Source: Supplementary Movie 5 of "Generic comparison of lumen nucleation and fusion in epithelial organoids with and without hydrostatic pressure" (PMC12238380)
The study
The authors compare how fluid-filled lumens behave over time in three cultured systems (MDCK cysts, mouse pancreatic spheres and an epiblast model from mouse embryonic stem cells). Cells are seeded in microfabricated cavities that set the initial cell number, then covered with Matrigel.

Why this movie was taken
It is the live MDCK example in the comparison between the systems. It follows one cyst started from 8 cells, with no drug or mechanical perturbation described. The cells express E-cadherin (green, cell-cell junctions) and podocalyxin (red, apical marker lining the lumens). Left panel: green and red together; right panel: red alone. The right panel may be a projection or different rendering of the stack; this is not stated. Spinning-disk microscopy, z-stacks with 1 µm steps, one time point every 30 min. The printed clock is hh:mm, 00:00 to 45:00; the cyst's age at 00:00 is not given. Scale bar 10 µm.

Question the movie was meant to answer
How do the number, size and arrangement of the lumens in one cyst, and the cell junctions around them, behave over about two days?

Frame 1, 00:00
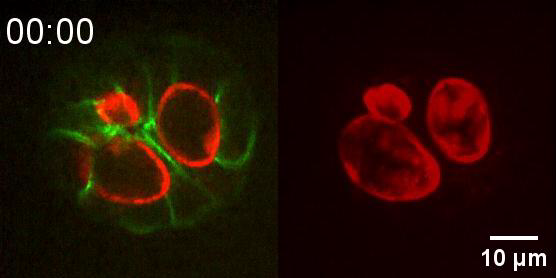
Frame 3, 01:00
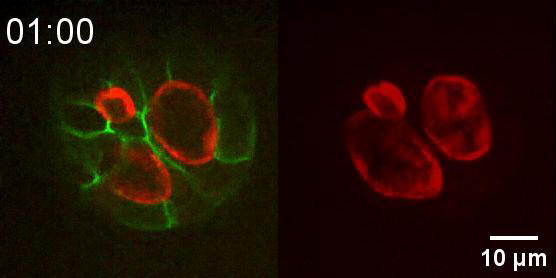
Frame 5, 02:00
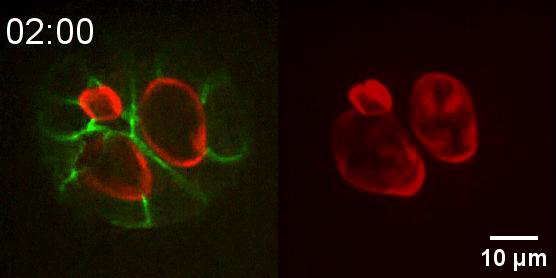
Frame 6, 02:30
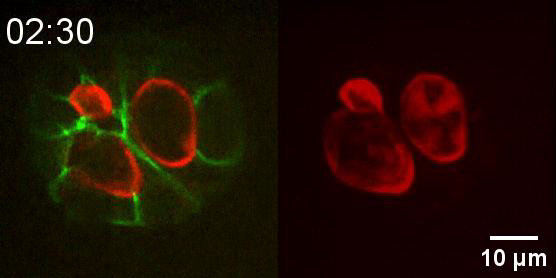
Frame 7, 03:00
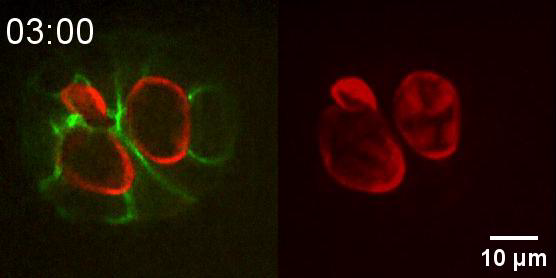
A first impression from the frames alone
The final single lumen seems to keep a podocalyxin map of the lumens it came from. Seen: at the start the small lumen is densely labelled and the lower large one dimmer in the podocalyxin-only view. After the first fusion the dense cap stays at the small-lumen end. After the second, angular bright patches stay on the old second-lumen wall. At 45:00 a bright strip still lies on the side of the old small lumen, bright patches on the side of the old second lumen, and the weak sector lies in the part that apparently descends from the dim lower lumen. Established: tight junctions restrict mixing of apical membrane between cells. Inference: fusion joins fluid and geometry while each apex keeps its own podocalyxin level, so the common wall is a mosaic of lumen origin. Cell identity was not tracked, and the strip is hard to follow around 27:00-31:00.

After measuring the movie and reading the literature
Merged cyst wall is patchy, not an origin map
After three fluid spaces in one kidney-cell cyst merge, its wall stays unevenly labelled by the surface marker podocalyxin, but the pattern changes over hours, differs between the two views of the movie, and does not record which space each piece of wall came from.

The claim is that when lumens fuse in this MDCK cyst, each piece of wall keeps the podocalyxin level of the lumen it came from. The decisive tests, cell tracking through the z-stack and true surface density, cannot be run here. The two that could be run went against it. Everything below is one cyst and two fusions.

Much of the description is visible in the right panel. The small lumen is dense and the lower lumen dim at the start. A bright cap lies on the old small-lumen side throughout, a right-hand patch from the second lumen lasts to the end, and the weak lower-left sector does descend from the lower lumen. That is three of five wall pieces.

The other two break the map. The late bright patch at the bottom tracks back to the wall of the dim lower lumen; an E-cadherin junction lies between it and the second-lumen patch in 11 of 11 overlay frames. The upper wall of the bright second lumen fades from 163 to 68. So one late bright patch comes from the dim lumen, and a wall from the bright lumen ends dim.

The left panel, which looks like a single slice, weakens the map further. Around the second fusion the lower-lumen wall there is 170, against 149 and 99 on the second-lumen side, so it was not the dimmer wall. At the end the right and bottom patches (66 and 82) do not stand out, and the cap was below the rim median at 18:30-25:00 before becoming bright. Only the late cap and the weak lower-left sector appear in both views. Without rotation, the 22:30 pattern has no positive match at 45:00: 0.03 in the right panel and -0.27 in the slice; allowing rotation restores 0.62 in the right panel (24 deg) and 0.34 in the slice.

Brightness can change greatly inside one lumen before it fuses. As the second lumen shrank from 283 to 123 um2 in projection, its mean red rose from 54 to 101 while its summed red fell from 353k to 285k. Compression of a roughly constant amount of marker would do this; so could folding and overlap. I infer that compression and viewing geometry together explain most of the pattern. Compression is not shown for the bottom patch: its slice signal and its summed signal both fell.

There is also a background step between 14:30 and 15:00, near-ceiling pixels after it, and a later halving of total red. Stable cell-to-cell differences remain possible.

The paper plots lumen size; I found no density analysis in the parts read. No other opened movie shows podocalyxin through a fusion. The nearest other paper opened links apical area to lumen shape in MDCK. The lineage map should be dropped.

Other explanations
1. Mosaic of lumen origin (about 5%). For: 3 of 5 pieces agree in the right panel. Against: C and A; in the slice the lower-lumen wall was not dimmer at fusion, and C and lower-left, both from the lower lumen, end at 82 and 17.

2. Stable differences between individual cells, unrelated to lumen origin (about 12%). For: sharp patch edges, a junction between B and C, B lasting from frame 36 to 91. Against: A, lower-left and cap change level severalfold or twofold. Cells not tracked.

3. Optics and display as the whole cause (about 18%). For: B and C are prominent in the right panel but not in the slice; gain step and near-ceiling pixels. Against: lower-left dimming and the late bright cap are in both views; opposed changes within frames 46-91 cannot be one global display change.

4. Bleaching or reporter loss: right-panel red falls from 1.40M to 0.72M, frames 36-91. Explains general dimming only.

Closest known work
PMC12238380 (source; passages opened): same movie; lumen shrinkage and fusion, not podocalyxin density.
PMC8460836 (nearest other paper; passages opened): MDCK spheroids; lumen shape set by preferred apical area and pressure. Same: apical area and lumen shape are linked. Differs: the passages read do not follow podocalyxin density through fusion.
PMC8329733 (abstract opening only): patterned apical bulkheads in hepatocyte lumina; different structure.
PMC1796660 (abstract opening only): podocalyxin induces microvilli; not tested here.
Tight-junction fence: established knowledge; searches did not return the primary papers. Left as new: nothing firm; only an untested possibility that some apices keep their own marker level.

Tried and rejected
- My first left-panel rim measurement searched only to 50 px and missed much of the rim (radii 43-79 px); withdrawn and replaced by a check. The E-cadherin kymograph in a check used the same limit and is not used.
- Watershed outlines of lumen 2 leaked from about frame 23; replaced by hand outlines.
- A single gain factor across frames 30-31 is not identified (slope 1.08, offset 13; 29-to-30 control 0.86, 11); the 1.28-corrected sums are not used.
- Width at 60% of peak: A and B merge before about frame 57, and the cap width at frame 41 is a merge; not used. C's narrowing (86 to about 40 deg) is not taken as proof of compression.
- Freely rotated correlations from frames 14 and 22 peak at large or changing angles; no evidence of memory.
- B before frame 26 and the gap before frame 28 jump between features; not used.

